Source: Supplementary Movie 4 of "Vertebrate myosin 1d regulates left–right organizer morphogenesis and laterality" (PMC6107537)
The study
The authors use TALENs to make frame-shift mutations in the motor domain of myo1d, which encodes an unconventional, actin-based myosin. They study Kupffer's vesicle (KV), the fluid-filled, ciliated left-right organizer of the zebrafish embryo, and test what Myo1d does in it.

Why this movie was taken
It is part of the fluid-flow test. FITC fluorescent beads (0.2 µm) were pressure-injected into the KV lumen of a living maternal-zygotic (MZ) myo1d mutant embryo at the eight-somite stage; Supplementary Movie 3 is the wild-type control. Single panel: DIC image (grey) merged with the FITC channel (green, beads). The beads serve as tracers of the fluid. Widefield microscope, 40x water objective. The methods state 2000 frames collected at 100 frames per second; the file has fewer frames, so its playback timing is unsure. No clock, label or scale bar is visible in the first and last frames.

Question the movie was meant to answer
How, if at all, do the beads move within the KV of a myo1d MZ mutant embryo, in what directions and how fast?

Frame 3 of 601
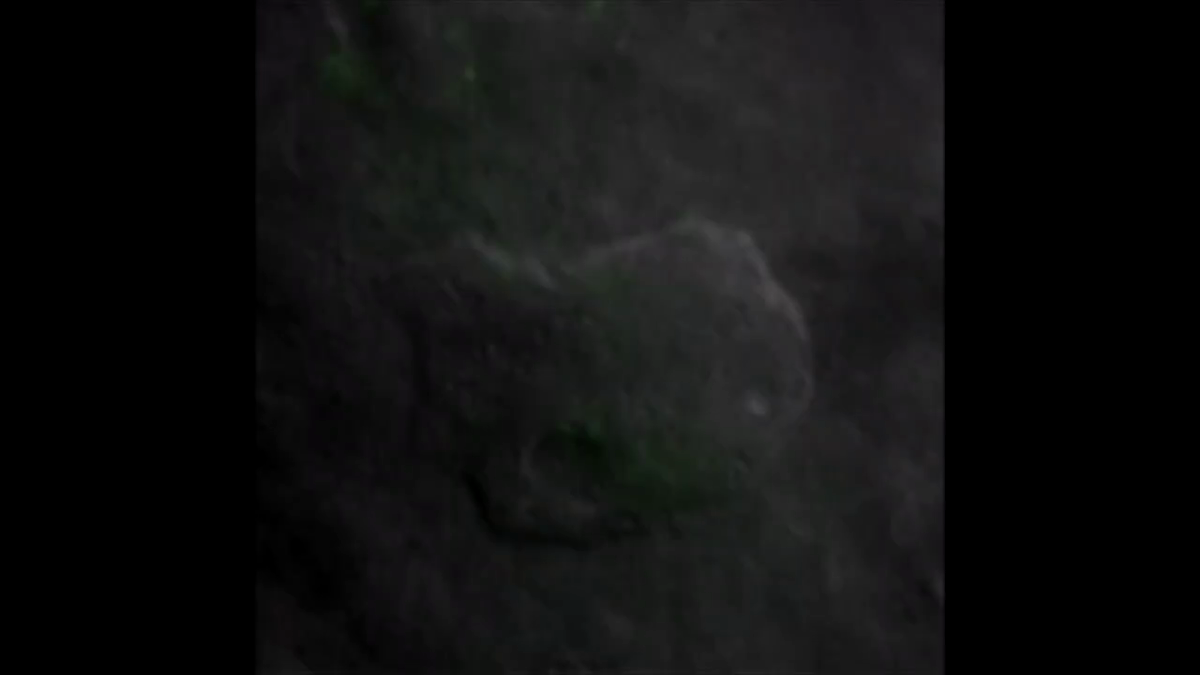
Kupffer's vesicle is a closed sac of epithelial cells around a fluid-filled lumen, most of them bearing one motile cilium. In wild-type zebrafish, ion secretion through channels such as CFTR draws in water and inflates the lumen, and tilted, rotating cilia drive a net counterclockwise flow in dorsal view. Cilia are denser anteriorly and dorsally, so flow is stronger there, and this asymmetry leads to lower dand5 on the left and left-sided southpaw expression. This embryo lacks maternal and zygotic Myo1d. An actin motor would not power ciliary beating, which uses dynein, but could plausibly affect flow through cell shape, ciliary placement or tilt, or membrane traffic that expands the lumen. Passive 0.2 µm beads test the result: directed flow should carry them along shared paths, whereas without it they should only jitter by diffusion.

Here the vesicle has a lumen, bounded by an epithelial wall visible in DIC, but its outline is lobed and indented rather than smoothly round. That could reflect poor inflation, the injection or the focal plane. FITC signal is a faint haze, strongest toward one side of the vesicle, with more in tissue outside, probably from leakage or out-of-focus beads. One bright grey body near the wall may be a bead clump or debris. A single frame cannot show whether fluid is moving.

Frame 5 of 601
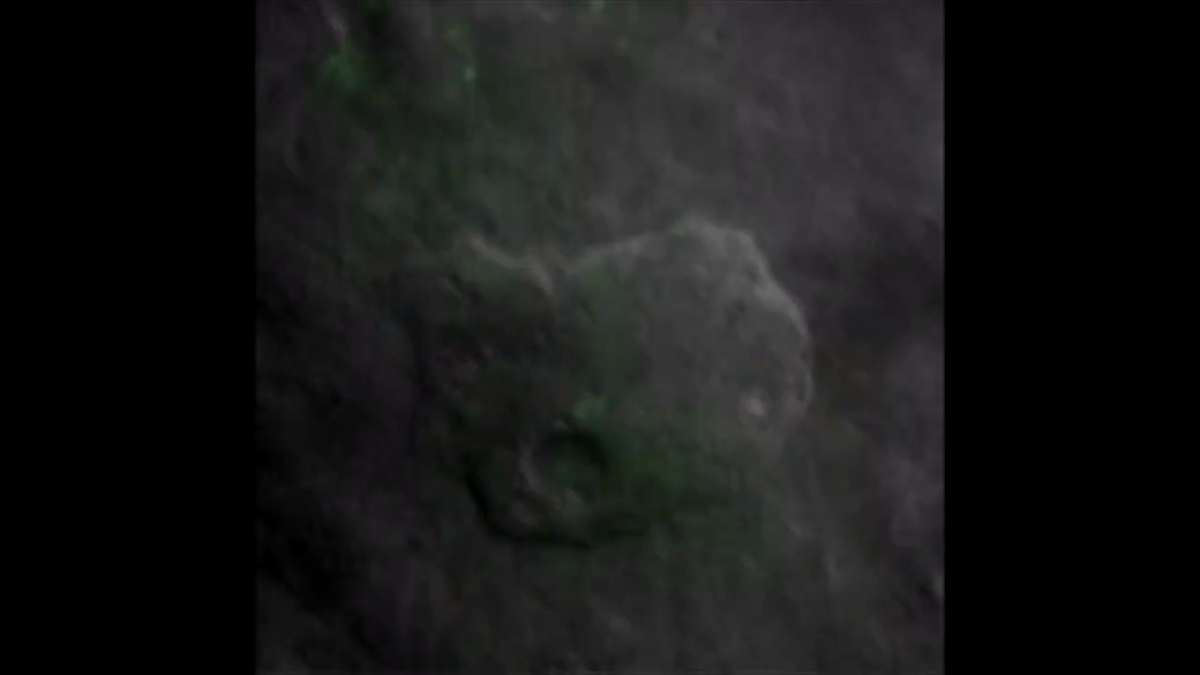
The vesicle shows no resolvable change over these two frames: its indented wall keeps the same outline and the pale body inside the lumen stays in place. The whole field brightens together, tissue included, so the stronger FITC signal does not mean that beads have entered or accumulated.

The clearer view does show FITC signal in the middle of the lumen, including a compact patch beside a rounded profile near the wall. That patch is probably a bead cluster, and the profile may be a bulging epithelial cell or a fold of the wall. The pale body has no obvious FITC signal, so debris or a detached cell now seems likelier than a bead clump.

Stillness here says little about flow. If the frames are tens of milliseconds apart, even wild-type flow, roughly ten micrometres per second in other studies, would carry a bead only about a micrometre or less. Separating weak flow from diffusion needs longer tracks.

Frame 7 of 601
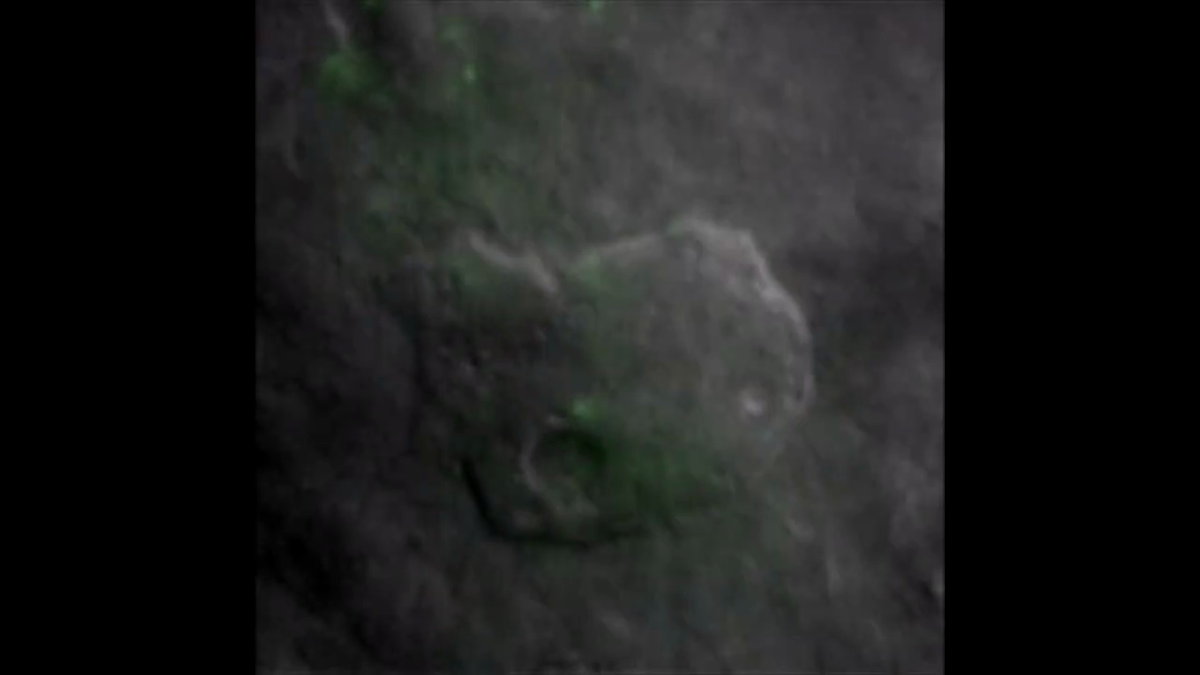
The vesicle again shows no resolvable change: its wall, the deep notch and the pale body keep their positions. The field is still brightening as a whole, so stronger FITC signal again does not mean that more beads have arrived.

The clearer view shows a finely scalloped lumen border near the pale body, probably the apical surfaces of individual lining cells. The FITC patch beside the rounded profile looks more compact, and its apparent shift is too small to separate from the changing contrast. If it is a bead cluster, it could be stuck to the wall or sitting in slow fluid, since flow falls toward zero at a surface away from beating cilia.

Diffusion would not show yet either: a free 0.2 µm bead in watery fluid should wander only a few tenths of a micrometre in tens of milliseconds. Weak flow, absent flow and immobilised beads all remain possible.

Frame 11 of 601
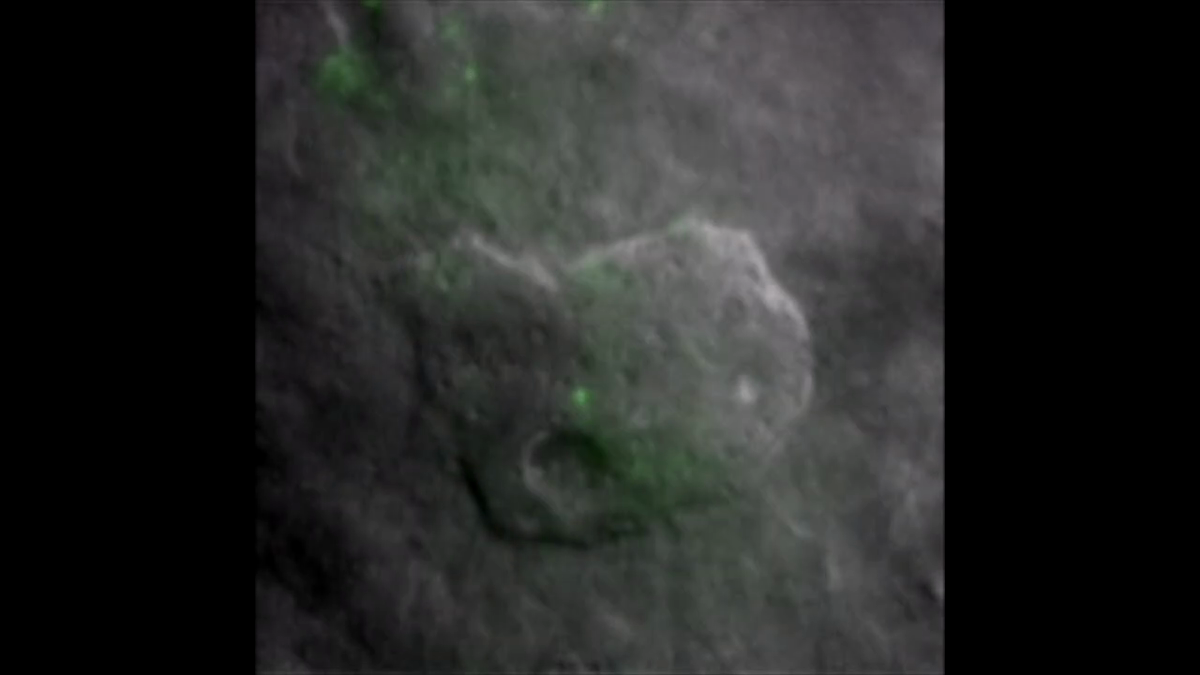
The fluid in the lumen now seems to be moving. The FITC patch shifts away from the rounded profile, and the pale body shifts the same way, toward the notched side of the vesicle, while the wall and rounded profile stay put. The embryo itself has therefore not drifted. The patch has also tightened to a bright spot, probably a bead or small cluster coming into focus. This weakens the earlier idea that it was stuck to the wall.

Two well-separated bodies moving in parallel suggests that fluid carries them, probably pushed by beating cilia. The pale body, much larger than a bead, should diffuse too slowly to move this far if frames are tens of milliseconds apart. Loss of Myo1d has then not abolished fluid motion here. Parallel paths do not yet show a vortex: a circulation centred beyond both bodies, a local stream or brief settling after injection could each explain them. Longer tracks must show whether the paths curve around the lumen.

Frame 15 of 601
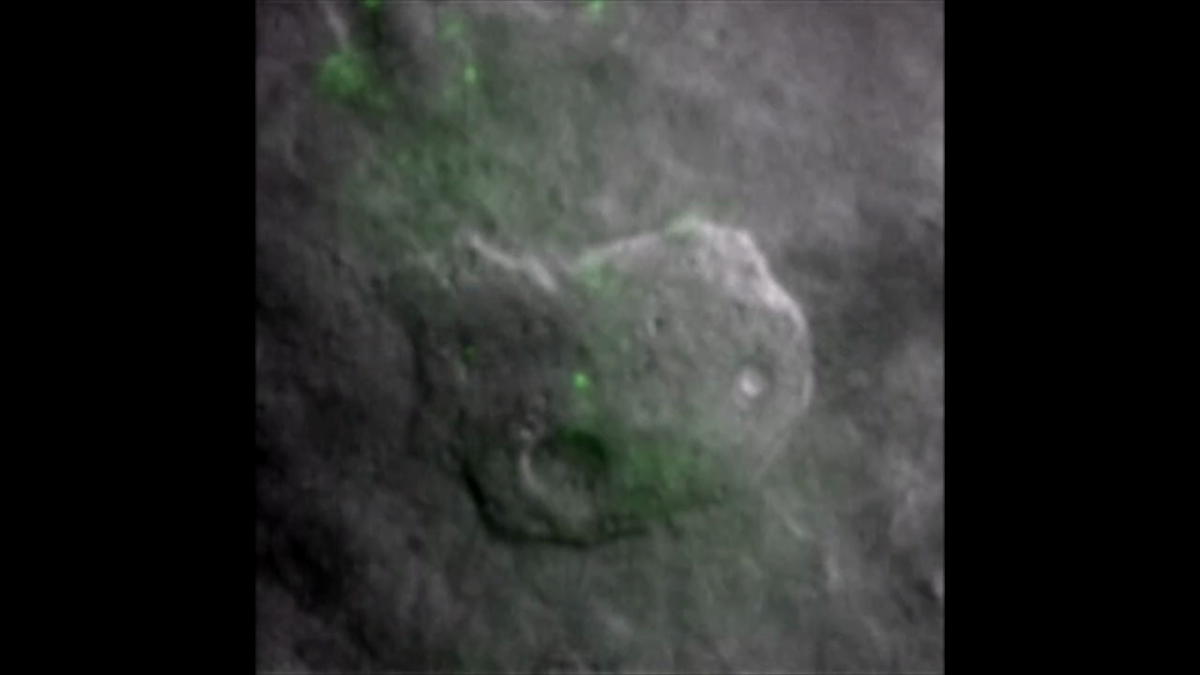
Fluid in the mutant's lumen is still carrying material, but not at the same rate everywhere. The bright bead or cluster continues toward the notched wall at a steady pace, covering roughly one-twentieth of the vesicle's width. The pale body advances about half as far and may be veering slightly toward the wall beside it, so the paths no longer look strictly parallel. Slower fluid near that wall would explain the lag, since drag from the epithelium weakens flow away from effective cilia, although the pale body could also be brushing cells.

The pale body slows as it turns, but the bead does not, so the two are not sharing a general lull. I would still not quote a speed in micrometres, because scale and playback rate are unsure. The shared heading argues against a single vortex centred between them. A faint FITC spot appears in the lobe across the notch, probably a bead entering focus, which gives another possible tracer there. Neither path has curved clearly enough to show circulation.

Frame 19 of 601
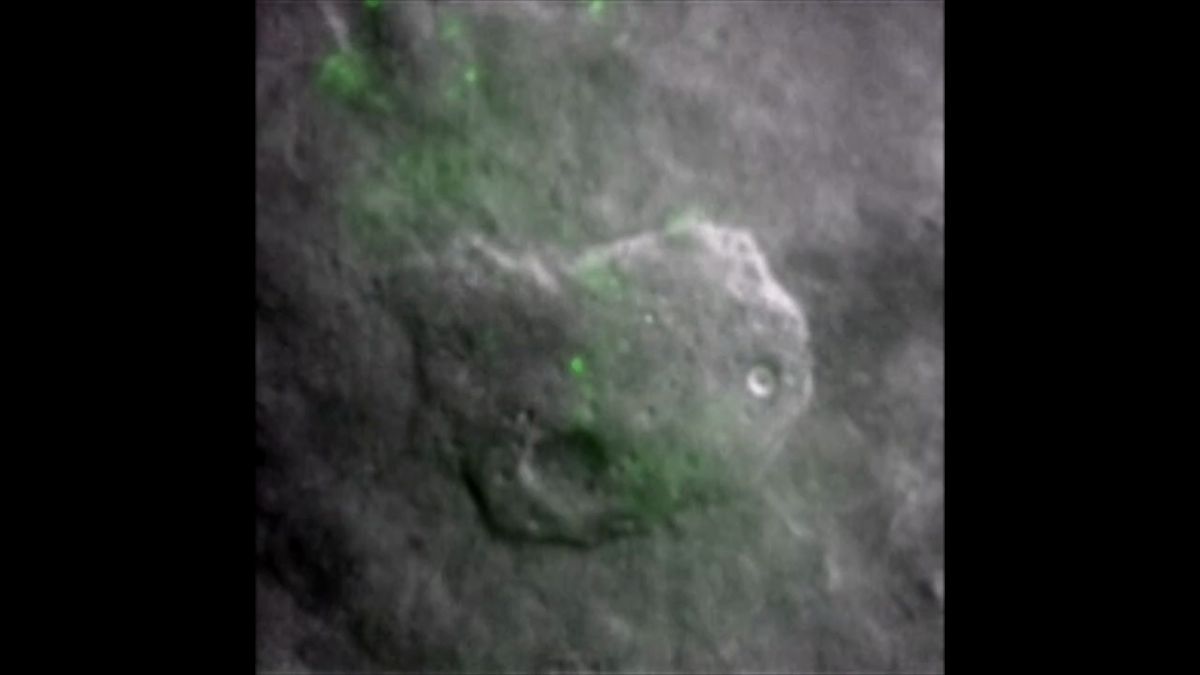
Flow in the mutant's lumen now looks less uniform. The bright bead or cluster still heads mainly toward the notched wall, but the pale body turns toward the side wall beside it, so their paths diverge by roughly a right angle. This weakens my earlier inference of a shared heading. The bead covers about the same distance as in the previous four frames, while the pale body moves about half as fast, so local flow still differs between the two places.

Neighbouring streams driven by differently placed or tilted cilia could separate the paths, as could motion in depth. The pale body has sharpened into a rounded, refractile profile, so it may be changing depth; a detached cell or a droplet fits better than a bead clump. The faint FITC spot across the notch shifts toward the lumen's middle and then fades, too weakly to count as a reliable track. The wall holds still, so the lumen is not visibly contracting, but neither path yet shows a complete vortex.

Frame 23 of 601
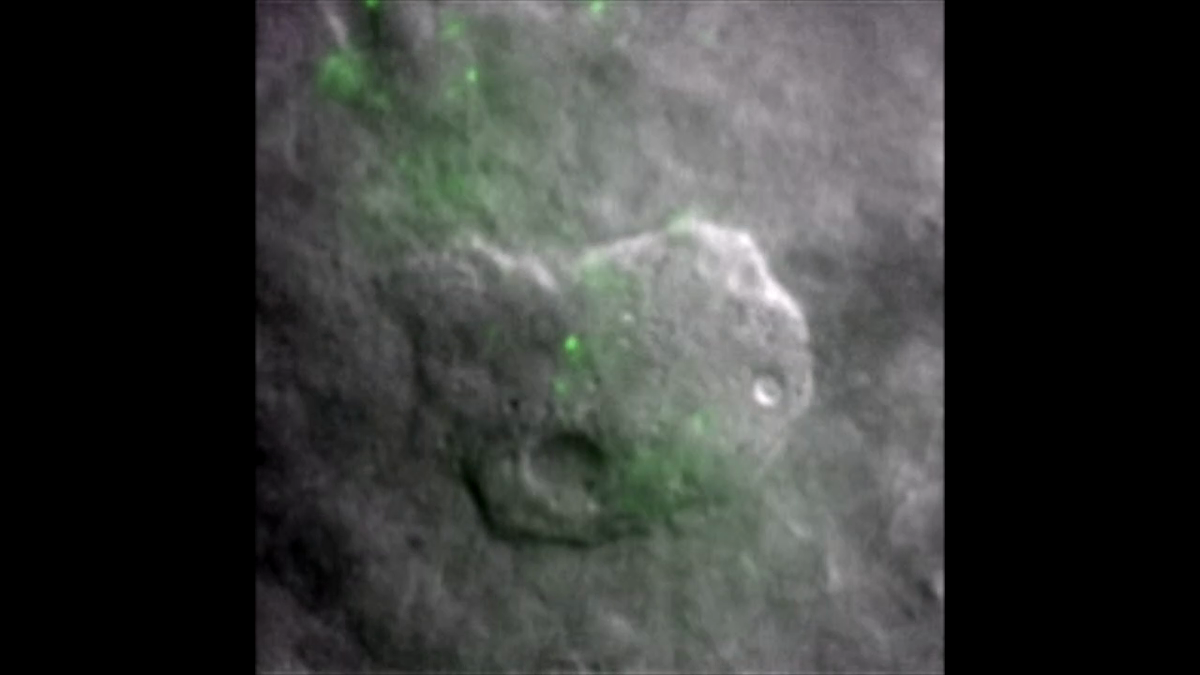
Fluid in the mutant's lumen now moves in opposing directions on its two sides, the first hint of circulation. The bright bead or cluster keeps heading for the notch, and a fainter FITC spot follows it while veering to the far side of the vesicle. The pale body, having risen and then turned to the side wall, now moves back away from the notch, so it has completed most of a small loop. A small refractile speck between them crosses toward the bead's side.

Cilia beating over different patches of epithelium could produce one off-centre swirl or several smaller eddies; the pale body's tight turn could be a local eddy near the wall, and four partial tracks cannot decide. The embryo's orientation is unstated, so I would not yet compare the sense of rotation with wild type.

The bead has kept a fairly steady pace since it came into focus, about one-eightieth of the vesicle's width per frame, far more directed than diffusion would allow.

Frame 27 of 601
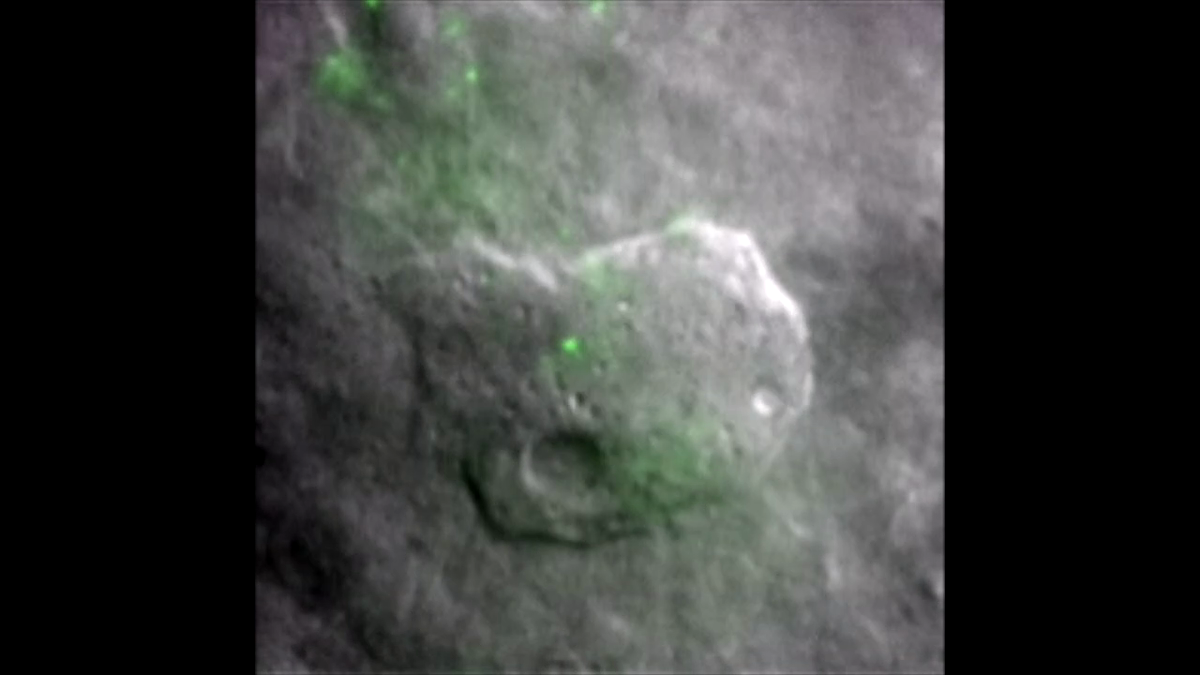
Fluid in the mutant's lumen keeps moving in opposing directions, supporting the hint of circulation, but the bright bead or cluster has stalled. The pale body continues away from the notch along the side wall and nearly closes its small loop, while the small refractile speck moves toward the notch. A group of refractile granules comes into view beside the rounded profile and also heads notchward, which adds a fresh tracer on the bead's side.

The bead might sit near the still point of a local eddy, be moving in depth, or be snagged on a cilium or the floor or roof of the vesicle; a pause alone cannot separate these. A lull in the whole flow or in frame timing is not the cause, because its neighbours keep moving while it does not. Flow between the notch and the rounded profile therefore persists without Myo1d but is locally uneven. The fainter FITC spot advances slightly toward the notch, then blurs away, probably leaving focus. No FITC bead has completed a loop.

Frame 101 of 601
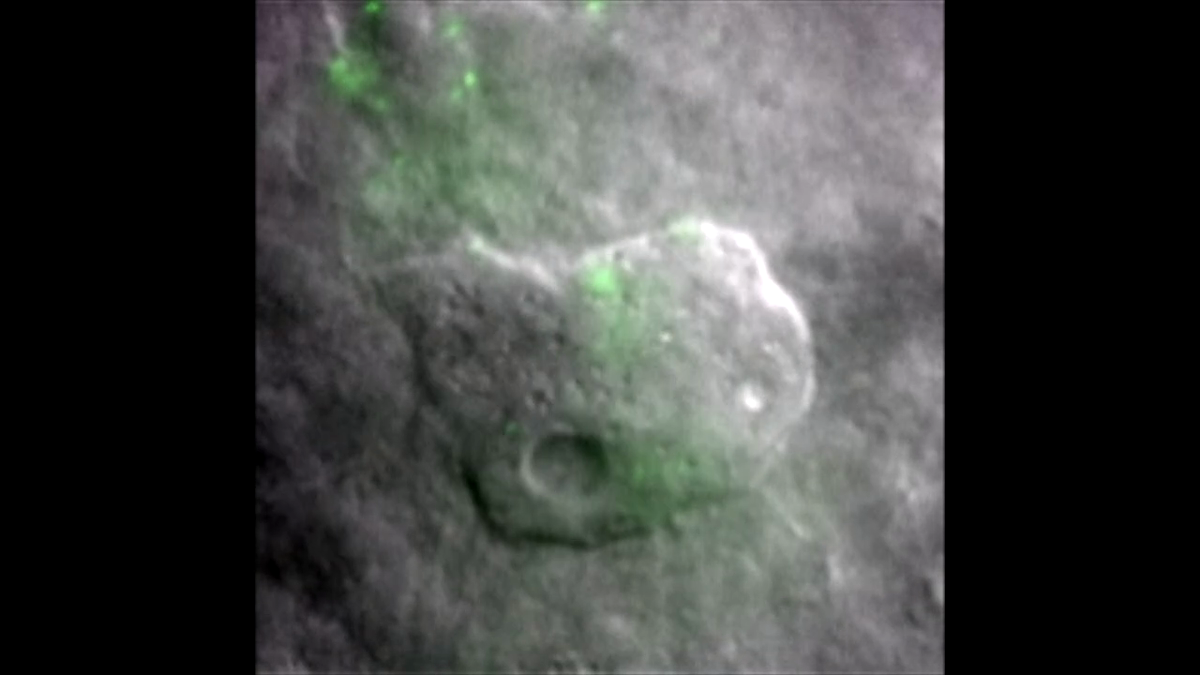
Fluid in the mutant's lumen carries the bead or cluster out of the middle and into the lobe on the far side of the notch from the pale body. The bead pauses for about ten frames, then resumes its path toward the notch, so permanent snagging is unlikely. It turns along the inside of the notched wall, defocuses and fades in that lobe by about frame 80. Later, a small refractile speck drifts the other way, toward the pale body's side. Notchward flow therefore seems to divide at the indented wall.

The pale body does more than shift back and forth. It goes around its small loop about three more times in the same sense, over an area roughly one-fifteenth of the vesicle's width, and ends near where it began. Each turn takes about two dozen frames, far slower than a ciliary beat (tens per second in other studies), so a small eddy in that lobe fits better than knocks from one cilium; a loose tether could confine it.

FITC signal strengthens beside the notch and a small spot appears near the rounded profile, probably beads entering focus. Uneven ciliary forcing and the indented wall could together divide the flow; neither is measured here.

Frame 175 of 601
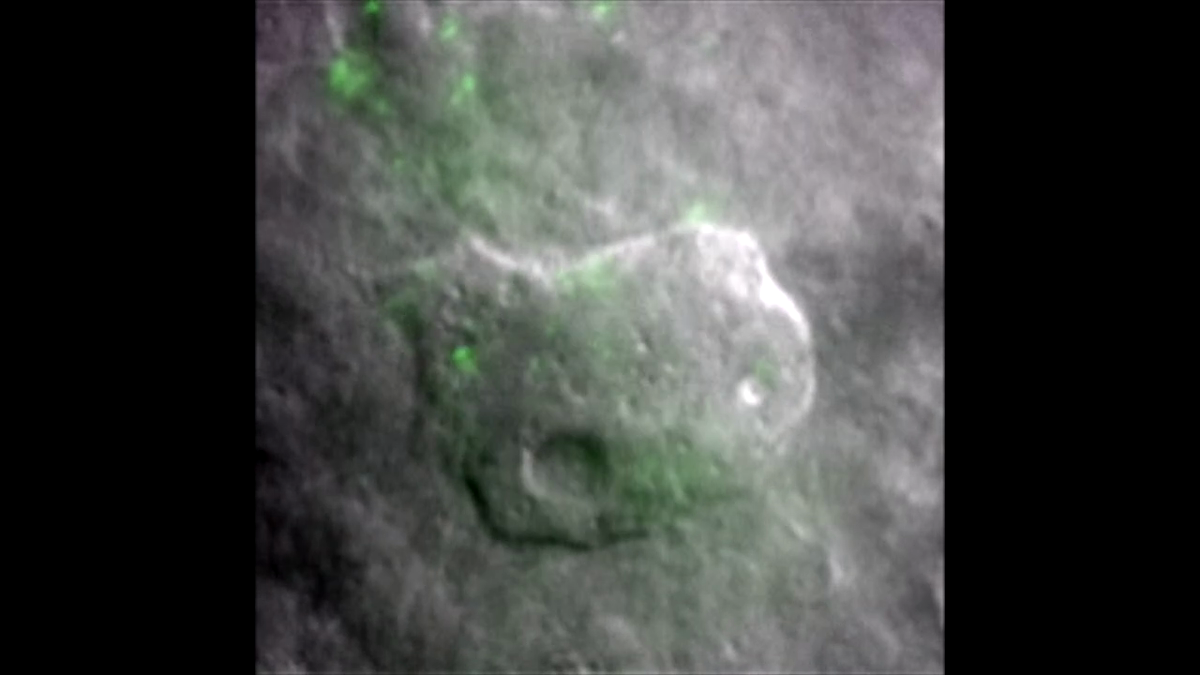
The mutant's lumen now shows a real, off-centre circulation. FITC beads or clusters leave the notch, cross the middle of the lumen to the rounded profile, sweep to the side wall opposite the pale body and turn back inward, in about seventy to eighty frames. A second spot follows the first on nearly the same route, and such a shared, curving path cannot be diffusion. Bead identity is inferred across frame gaps and a brief loss of focus.

The earlier notchward bead fits the return arm of this loop as far as the notch, where it left for the far lobe. Fluid reaching the indented wall can thus either re-enter the loop or leave it.

The pale body makes about one more small turn without leaving its place, in the same sense as the main loop, so its lobe probably holds a small circulation of its own beside the main orbit. One bead overlaps the rounded profile's edge, so fluid probably passes above or below it.

Ciliary beating thus seems able to organise circulation without Myo1d. Whether the flow is weaker, or its centre displaced, needs calibrated wild-type tracks; without known orientation, its handedness cannot be judged.

